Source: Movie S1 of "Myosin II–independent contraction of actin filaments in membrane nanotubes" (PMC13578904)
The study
The authors pull thin membrane tubes (nanotubes, or tethers) out of the axons of cultured chick embryo dorsal root ganglion neurons, with an optically trapped bead or a glass microneedle. They measure force and image actin in the tubes, and use drugs, mutant proteins and a physical model to ask how forces arise there.

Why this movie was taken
It is part of the basic description of actin in a pulled tube. The tube was pulled with a glass needle and imaged on a Leica SP8 confocal microscope. No drug treatment is stated. Single greyscale panel; the signal is fluorescently labelled actin (caption: "pCAG-mCherry"; the text names LifeAct-mCherry and pCAG-Actin-GFP, so the exact probe is unsure). In the related figure the axon end (base) of the tube is at the top and the needle tip at the bottom; the movie appears to have the same orientation. The printed clock runs from 00:00 to 22:47, most likely min:s, or about 3.3 s per distinct frame. Scale bar 5 µm.

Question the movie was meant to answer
How is actin signal distributed along the tube, and does its extent, brightness or shape change over time?

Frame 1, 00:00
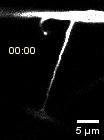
The axon is a cylinder of plasma membrane held by a cortical actin-spectrin skeleton around a microtubule core. Pulling on the membrane with a needle draws out a nanotube, whose membrane tension and bending stiffness, along with its attachment to the cortex, resist extension. A fresh tether is generally thought to be mostly membrane and cytosol, but in other cells pulled tethers fill with F-actin and then behave like filopodia (PMC8960877). Filaments inside could bear load or, with myosin or by turnover, generate pulling force. The experiment asks how far actin reaches along the tube and whether that changes.

Here the tube is already about 21 µm long and straight, so it is probably under tension between axon and needle. Actin signal is continuous with the axon and strongest over the proximal half, then tapers to a faint thread near the needle, which suggests actin supply from the base. The gradient alone cannot separate filaments from soluble probe in a tube that is wider near the axon, and saturation hides differences in the axon and proximal tube. The weak slanted patch at the far end is probably the needle tip itself, seen through a coating dye (the needle in a companion movie carries one) or adhering membrane, so it should not be read as actin. Nearby, the axon carries a short, curved protrusion with a bright spot at its end, perhaps a filopodium or a retracted tether. Time zero is the start of imaging; the tube's age is unknown.

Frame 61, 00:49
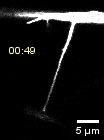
Actin is probably spreading outward from the axon into the tube. Strong signal now reaches a few micrometres farther, and the distal thread is modestly brighter, with a small spot near the needle. The tube stays about 21 µm long, so stretching does not explain this. Filament growth, flow, or diffusion of probe could all contribute, as could the thin thread coming into better focus. Small kinks and a brief side bump appear along the tube without a path I can follow. They may be local bending of an uneven actin core or just motion during scanning.

The neighbouring protrusion is long, flexible and free-ended. It sweeps around within seconds, shows a hairpin by about 00:24, and then folds up against the axon, leaving a straight limb and a short spur visible. Actomyosin contraction or filament twisting could bend it, as in other filopodia, but passive drift is possible. The earlier bright "end spot" was therefore probably a part of this protrusion crossing the focal plane, not its true tip.

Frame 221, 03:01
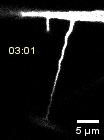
Actin at the far end makes a first, brief withdrawal toward the axon, while the proximal, actin-rich part bends repeatedly. The spot near the needle moves from about 21 to just under 20 µm from the axon by 01:10 (about 3 µm/min). The bright end then drops back to roughly 16 to 17 µm by 01:40, leaving a faint thread that still reaches the needle. The outward spread I inferred earlier was thus followed by basal movement rather than simple fading.

A sharp kink with a small side spike forms about 3 µm from the axon by 01:12 and shifts about 1 µm toward it while relaxing into a gentler zigzag. The core nearly straightens by 02:19, bends again at 02:39 and eases by 03:01. The tube lengthens by roughly 1 to 2 µm as the needle end moves away from the axon, so overall slack is an unlikely cause. A fluid membrane tube under tension should stay straight, so the kinks favour stiff actin bundles inside it. Filament growth, twisting or myosin contraction could bend these, as in filopodia, though the frames cannot say which. The spike may be a bundle end pushing out the membrane.

Beside the tube, the folded limb disappears against the axon, while the spur sharpens to about 3 µm, by growth or by swinging into focus.

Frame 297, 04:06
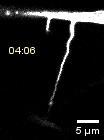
Actin at the distal end of the tube is being carried back toward the axon, farther than in the first brief withdrawal. A bright spot leaves the needle end at about 03:14 and moves steadily up the tube, covering about 3.6 µm by 04:06 (roughly 4 to 5 µm/min), while the needle patch stays put and the thread behind it fades. In other cells, beads coupled to actin along pulled tethers travel toward the cell body at about 9 µm/min, with wide scatter (PMC8960877), so this speed suits retrograde flow: a filament bundle is probably being drawn basally, perhaps by myosin. A sliding membrane bulge carrying probe is the main alternative. Membrane detachment is less likely, because a freed tether should recoil within seconds, but the last stretch is now too faint to rule it out.

The proximal tube straightens until 03:34, then bends again into a sharp zigzag as the spot travels. Both could come from one stressed actin core, though timing alone does not show this. The neighbouring spur wags, shortens, then recovers, and bright puncta, possibly actin patches, appear in the dim stretch of axon beyond it.

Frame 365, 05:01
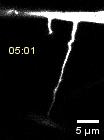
The distal actin is still being drawn toward the axon, but unevenly. The spot moves about 3 µm farther up the tube, averaging roughly 3 µm/min: it creeps, nearly pauses by 04:33, advances about 1 µm by 04:43, then slows. The thread behind it now runs continuously to the needle, so the detachment I left open is unlikely. Actin is being transported inside an anchored tube of nearly constant length.

The proximal zigzag also travels basally. Its outer corner, about 7 µm from the axon at 04:06, softens to a small step near 6 µm by 04:29, then deepens again from about 04:43 into a sharp step near 5 µm that persists. This is one bend relaxing and sharpening while it moves at about 2 µm/min, more slowly than the spot, so flow of a shared bundle is plausible. Its sharpening follows the spot's quick advance. In filopodia, twisting filaments can buckle an actin shaft, shortening it and pulling on its far end; myosin-driven flow could do the same, and one coincidence cannot decide. By 05:01 the tube also bends slightly at the spot, perhaps where a stiff bundle ends.

The neighbouring spur keeps wagging at about 3 µm, and the axonal puncta rearrange.

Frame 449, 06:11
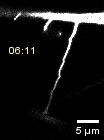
The distal actin keeps moving into the main column while the proximal core relaxes from its buckled state. The bend about 5 µm from the axon persists to 05:26, shifts roughly 1.5 µm toward the axon by 05:48, and softens, leaving the proximal tube nearly straight. Basal flow of a bent bundle could explain this, though a moving zone of bending would look similar.

The travelling spot goes from about 16 µm at 05:03 to 14 µm by 06:00, slowing from about 3 to 2 µm/min and fading into the column as it goes. Small bends appear near 13 µm, and the mid-tube then brightens. Distal actin has probably merged with the column, but new supply from the axon could contribute. A continuous thread reaches the needle again.

The tube shortens by a little over 1 µm between about 05:10 and 06:11, mostly because the needle end comes nearer the axon. Actin spanning the tube might pull it in, but needle drift or sliding of the membrane contact would look the same.

The neighbouring spur swings without clear net growth. The axonal puncta I called possible patches were probably part of a protrusion: they resolve into a 2 µm rod projecting from the axon. An isolated spot at 06:11 may be another protrusion crossing focus.

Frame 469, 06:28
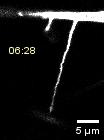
The tube is re-angling while keeping its length near 21 µm. Between about 06:13 and 06:20 its distal end shifts roughly 1 µm along the needle, while its base moves less, so it stands more nearly perpendicular to the axon. This is the shorter path a tense membrane tube would favour, so the adhesion has probably slipped; needle or axon movement could contribute. The remaining proximal bend softens as the tube pivots, so passive tension may help straighten the actin core.

A small actin spot brightens at the distal end from about 06:20, with a dim gap between it and the needle patch by 06:28. Actin may be starting another basal retreat, but displacement is still too small to tell. The lack of recoil suggests a thin or out-of-focus membrane link persists.

Correction: the isolated spot is probably part of the neighbouring protrusion, since a faint arc joins it to the spur's tip before it fades. The spur is thus probably the in-focus base of a longer, flexible protrusion. The other axonal rod folds back against the axon.

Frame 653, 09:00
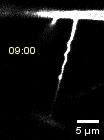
The actin core is making a second, larger retreat toward the axon, confirming the one I suspected at 06:28. The distal spot goes from about 21 to 13.5 µm from the base: it advances about 1 µm between 06:45 and 07:00, almost pauses to 07:18, covers about 5 µm by 08:02 (about 7 µm/min), pauses near 14 µm, then edges on. The tube stays near 22 to 23 µm and a faint thread still reaches toward the needle, so actin is withdrawing inside anchored membrane.

The stepwise motion suggests a bundle pulled against intermittent resistance, perhaps by myosin or filament twisting. Bends form along the whole core by 06:58, including a brief side knob near 13 µm. One about 3 to 5 µm from the axon lasts into the fast step but straightens at about 07:45 while the spot is still moving, so the bend is not needed to sustain retreat. A zigzag forms around 6 to 9 µm by 09:00. Such shallow bends take up far less than 7 µm, so buckling alone cannot explain the retreat; basal flow or distal disassembly probably contributes. The column brightens just behind the spot, as if actin is being compacted.

The neighbouring spur's in-focus part shortens to under 2 µm, while haze beyond its tip suggests the flexible end still sweeps.

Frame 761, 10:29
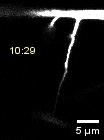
The actin core keeps moving basally, and a small packet of distal actin rushes in to join it. A spot leaves the needle at about 09:07 and runs from about 22 to 15 µm from the axon in some 25 s (up to about 20 µm/min), slowing as it meets the column near 14 µm by 09:44. The faint thread empties behind it. This is several times faster than the core's own flow, so a thin bundle recoiling after losing its distal hold, or a disassembly front, is likelier than steady transport.

The column's old bright end goes from about 14 to 11 µm (just under 2 µm/min), while the zigzag's inner corner travels from about 8 to 4 µm (nearly 3 µm/min). Similar directions and speeds favour basal flow of a shared bundle over distal disassembly alone for the main core. The corner's faster pace suggests the bend also propagates or relaxes as it moves. The zigzag sharpens to 09:30, then straightens by 10:00, leaving a side knob that drifts basally. This may be a bundle end or loop pressing on the membrane.

Tube length holds near 22 to 23 µm. The distal thread almost disappears at 09:45 and reaches the needle again by 10:29, through renewed filling or refocusing, so the membrane link probably persisted. The neighbouring spur regains about 2.5 µm in focus.

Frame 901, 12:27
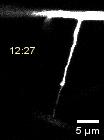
The tube refills with actin and begins a third retreat at the same time, so its actin core is being renewed as well as pulled back. From about 10:30 signal rises along the whole stretch from 12 to 18 µm from the axon within some 20 s, with little delay between near and far parts. That is not the pattern of a front growing out from the axon. Diffusing monomer and probe, assembly along existing filaments, or a straighter tube coming into focus probably contribute.

A spot forms about 1 µm from the needle by 10:40 and moves basally from the start, while brightening: it is near 20 µm at 11:05 and 15 µm at 12:27, averaging about 3 µm/min and reaching nearly 6 around 11:26 to 11:51. The tube stays 22 to 23 µm long and a faint thread still reaches the needle, so transport again occurs within anchored membrane.

Older material keeps moving below the new. The previous retreat's bright end creeps from about 11 to 9.5 µm by 11:44 and fades into the column, while the proximal knob flattens into the shaft and drifts from about 4 to 3 µm. These slower speeds nearer the axon mean the core does not flow as one rigid unit. Gentle bends return about 5 to 6 µm out as the retreat proceeds and remain at 12:27. The neighbouring spur fades to a stub and haze after 11:47, probably by swinging out of focus.

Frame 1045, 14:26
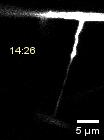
The third retreat resumes and becomes the deepest so far, emptying more than half of the tube of dense actin. The distal spot holds at 15 µm from the axon until about 12:58, moves to just under 10 µm by 13:46 (about 6 µm/min), nearly stalls, then advances to about 8.5 µm by 14:26. The tube stays near 22 to 23 µm and its thread still reaches the needle, so the core again withdraws within anchored membrane.

A bend about 5 µm from the axon precedes the fast phase, moves basally to about 4 µm by 13:06, then nearly straightens as the spot continues. Retreat therefore doesn't need sustained buckling, which favours basal flow of the bundle, probably by myosin. A new kink about 3 µm out at 14:14 accompanies the last, slower advance. The spot swells to about 1 µm wide, consistent with compaction, though saturation hides the actin amount; small beads trailing at 13:46 and 14:06 may be filaments left behind.

The emptied thread is mostly straight whereas the actin-rich part bends, supporting actin as the source of the kinks.

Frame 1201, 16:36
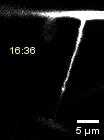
Residual actin collapses toward the axon, then the tube refills and a fourth retreat begins while the third's swelling is still clearing. A beaded thread reaches nearly to the needle until 14:36. Its bright end then sweeps basally from about 17 to 12 µm from the axon within some 15 s (over 20 µm/min), leaving the far tube almost empty and a bright patch near 11 µm. That outpaces the swelling and the earlier main retreats, so a thin bundle recoiling after losing its hold, or disassembling from its end, is likelier than flow; a brief focus change could add to it. The swelling itself creeps from about 8 to 5.5 µm by 15:20, lingers, and flattens into the shaft by 16:13.

From about 15:20 signal returns distally, its last few micrometres filling within about 10 s by 15:50, too fast for ordinary filopodial growth. A faint spot is visible near 20 µm by 15:35, before the stretch on its axonal side fills, so assembly near the far end or along existing filaments, fed by diffusion, is more likely than a growing front; refocusing is possible.

That spot retreats to 19 µm by 16:07, almost pauses, then runs to about 16.5 µm by 16:36 at 8 to 10 µm/min as the proximal bend straightens. This again favours basal flow over buckling. The tube lengthens about 0.5 µm during this step as the needle end moves away.

The axon edge forms a small tent at the tube's base, possibly from greater tube tension or axon movement. The neighbouring protrusion reappears as a 5 µm haze.

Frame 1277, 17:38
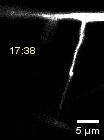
The fourth retreat continues in steps, again packing actin toward the axon within an anchored tube. The distal spot goes from about 16.5 to 12.5 µm from the base. It covers just under 2 µm by 16:55 (5 to 6 µm/min), almost stops until 17:08, then resumes at about 4 µm/min and thickens as it goes, consistent with compaction.

The core is nearly straight during the fast step, and its zigzag 4 to 7 µm from the axon is clearest at the pause. Buckling therefore does not appear to drive this step. The bundle may instead bend as basal flow pushes it against resistance nearer the axon. A single bend about 4 to 5 µm out remains.

The tube is longest, by nearly 1 µm, around 16:40 to 16:55 and returns to its earlier length by 17:10, as the needle end moves out and back. Fast transport and a longer, straighter tube coincide here, but needle movement alone could explain the change in length.

Behind the spot, a thread reaches the needle by 17:08 and curves slightly at 17:18; residual filaments may stiffen it. The axon shifts about 0.5 µm toward the needle, perhaps pulled by the tube, though drift is possible.

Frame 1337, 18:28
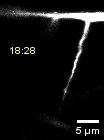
The tube refills with actin and a fifth retreat begins before the fourth's material has cleared. At 17:38 to 17:40 a new spot appears 19 to 20 µm from the axon, and signal brightens between it and the old swelling near 12 µm. Since a faint thread already filled that stretch, this is probably diffusion and assembly along remaining filaments, or refocusing, rather than tip growth. The spot moves basally from its first appearance, so refilling and retreat overlap. The old swelling flattens and moves to about 10.5 µm by 18:12, then blends into the column.

The new spot, briefly angular with a side spike at 17:55, goes from about 19 to 17 µm by 18:09 (roughly 4 µm/min), then slows to under 1 µm/min. From about 18:12 a smaller, fainter spot runs in behind it from about 21 to 18.5 µm within some 15 s, first at nearly 15 µm/min, and slows as it closes on the main spot. This may be a thin residual bundle collapsing onto the core.

As the main spot slows, the bend 5 µm out becomes a zigzag at 5 to 7 µm. Bending during slow transport fits a bundle meeting resistance, although twisting remains possible. Dimmer segments there suggest the core bends out of focus or is locally thinner.

The tube's base shifts nearly 1 µm along the axon, mostly after 18:03, perhaps by sliding in the membrane; the neighbouring root shifts slightly too, so axon movement contributes.

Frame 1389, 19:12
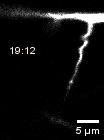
The fifth retreat continues while the actin core buckles more tightly near the axon. The distal spot goes from about 16.5 to 14 µm from the base: it creeps until 18:42, moves at about 5 µm/min to 18:57, pauses, then advances again by 19:12. The tube stays about 22 µm long, though its last stretch before the needle is nearly invisible.

A sharp kink forms about 5 µm out by 18:35 and moves to 3.5 µm (about 2.5 µm/min), while a second bend follows from about 8 to 6.5 µm. Their shared direction favours basal flow of a bent bundle. The kink's middle limb stays dim between bright limbs, probably because the core coils out of focus, as twisted filopodial shafts do, although a thinned or broken bundle is possible.

Here bending sharpens before and persists through a fast step, so the link between bending and slow transport I drew earlier is not consistent; hidden coiling could take up some length. Tube base and neighbouring root shift together, about 0.5 µm, suggesting axon movement.

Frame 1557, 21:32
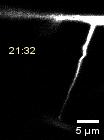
The actin core refills the tube, and its next retreat stops early and then reverses. The fifth retreat's spot reaches about 13 µm from the axon by 19:39 and fades there. A separate swelling, already near 11 µm at 19:29, creeps to about 10 µm by 19:57 and onward. By then signal again reaches about 21 µm. A sixth retreat brings a distal spot to about 18.5 µm by 20:45 (roughly 4 µm/min). The same spot then moves back toward the needle, to nearly 20 µm by 21:19 (2 to 3 µm/min), and a thin thread reaches the needle by 21:32. This is the clearest outward displacement of compact actin so far, at a pace ordinary filopodial growth could match. Assembly has probably outpaced basal flow, or a stretched bundle lost its grip on its motor and slid back; the tube's length does not change.

The proximal kink relaxes by 19:57 and its dim limb regains brightness, so coiling out of focus is likelier than lasting breakage. Bright actin then fills the proximal 8 µm more evenly. A side spike appears 6 µm out at 20:22, and a new bend forms near 8 µm, sharpening into a step at 7 to 8.5 µm by 21:32. Its inner corner creeps toward the axon at only about 1 µm/min, slower than the earlier bends, so slow flow carries it while local compression or twisting of the core may sharpen it.

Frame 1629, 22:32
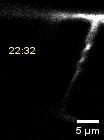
The actin core buckles further while its bend moves faster toward the axon. The inner corner of the step stays about 7 µm out until 21:52, then reaches roughly 5.5 µm by 22:22, mostly after 22:02 (about 4 µm/min). A second bend is clear near 8.5 µm by 22:22, so the step becomes a longer zigzag. The change from creeping to faster movement supports basal flow of the core as a cause. Compression or twisting of the core could still create the new bend.

Actin brightens modestly along the distal thread by 22:02, and no new retreat follows, so supply still roughly balances flow.

The tube shortens from about 22.4 to 21.5 µm by 22:22 as the needle end comes nearer the axon. Contraction of the core could pull the needle in, or needle movement could slacken the tube. A slanted needle crossing a shifting focal plane could also explain it: axon, tube and needle all blur by 22:32, so the dimming then is not evidence of actin loss.

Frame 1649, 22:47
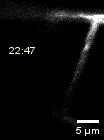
The actin core stops moving basally and its zigzag softens, leaving a nearly straight shaft as the movie ends. The bright node about 6 µm from the axon stays within a few tenths of a micrometre. At the 4 µm/min seen earlier, its bend should have moved about 1 µm, so basal transport has probably paused, as it did between earlier steps. The bend flattens gradually and the node dims last, by 22:47. The bundle may be releasing stored bending or twist, but continuing blur could also hide small kinks.

The tube stays near 21.5 µm, so the shortening I noted neither continues nor reverses. A faint thread still reaches the needle and no new retreat starts. Axon and tube dim together, so this isn't evidence of actin loss.

Over the whole movie, actin remained densest near the axon while its distal reach repeatedly collapsed basally and refilled, at nearly constant tube length. This fits a renewed, basally moving filament core, although myosin, twisting and turnover remain unresolved without force measurements or drugs.

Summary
The axon supplies actin to a membrane tube held at its far end by the needle. At 00:00 actin signal is continuous with the axon and tapers distally. A brief withdrawal of distal actin occurs between 00:49 and 01:40. Larger retreats toward the axon begin at about 03:14, 06:20, 10:40, 15:55, 17:40 and 20:00, usually in steps of 2 to 10 µm/min. The third goes deepest, to about 8.5 µm from the axon by 14:26. The last stalls near 18.5 µm at 20:45, then its spot moves about 1.5 µm back outward. Three faint distal remnants also collapse basally at 15 to over 20 µm/min (09:07, 14:36, 18:12). Distal signal returns repeatedly, sometimes within seconds and while the next retreat is starting. The tube stays roughly 21 to 23 µm long, changing by 1 to 2 µm mainly as the needle end moves, so actin mostly moves within anchored membrane. The actin-rich part kinks and straightens repeatedly, as expected of a stiff core under stress, and most bends travel toward the axon at 1 to 4 µm/min. Basal flow of a renewed filament bundle fits best. Myosin, filament twisting and turnover are candidate drivers, none tested here. Focus loss dims everything by 22:47.

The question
Partly answered. Actin signal is strongest and most continuous near the axon, and its distal extent, brightness and shape change repeatedly. A tapering column at 00:00 gives way to a kinked shaft with a distal bead at 05:01, then a column ending in a compact spot with only a faint thread beyond at 12:27. By 18:28 signal has spread distally again and another spot is retreating. These changes in extent and shape are clear. Absolute actin amount is not, because the axon and proximal tube saturate and the tube drifts through focus, especially at 22:47. Without a membrane or volume marker, filaments cannot be separated from soluble probe. A companion movie of a tube over 50 µm long also shows actin spots moving toward the axon, at about 9 to 10 µm/min, so basal movement is not peculiar to this tube, but two tubes do not show how general it is.

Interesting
1. Retreat and refilling overlap. New spots form near the needle end and move basally almost at once while the stretch between them and the column brightens (10:30 to 11:05, 17:38 to 17:50), and old material keeps creeping basally beneath. New actin may assemble near the far end or along remaining filaments rather than growing out from the axon as a front. I am confident of the overlap, less of where assembly occurs. Photoactivated actin beside a membrane marker, imaged in z-stacks, would test this and exclude refocusing.

2. Two speeds of basal movement occur: stepwise main retreats, and collapses of thin remnants several times faster that slow as they reach the core. The slow mode fits flow against intermittent grip. The fast one could be recoil of a released bundle or disassembly. In another companion movie actin-severing ADF is present in a pulled tube and its signal broadly follows actin, so severing is possible. Confidence in either mechanism is low. Simultaneous force recording with myosin, formin or ADF perturbation could test it.

3. The core buckles inside an apparently taut tube, but kinks do not consistently precede fast retreat; at about 07:45 the bend straightens while the spot is still moving. In other pulled tethers buckling occurs together with traction and is attributed to twist of the actin shaft (PMC8960877); in growth-cone filopodia bends sit where fascin-linked actin gives way to cofilin-decorated actin (PMC9068697). Flow against resistance or twisting could act here. The kinks are clear, their cause unknown. Fast three-dimensional imaging could reveal coiling, and altering bundling, ADF or myosin could separate the causes.

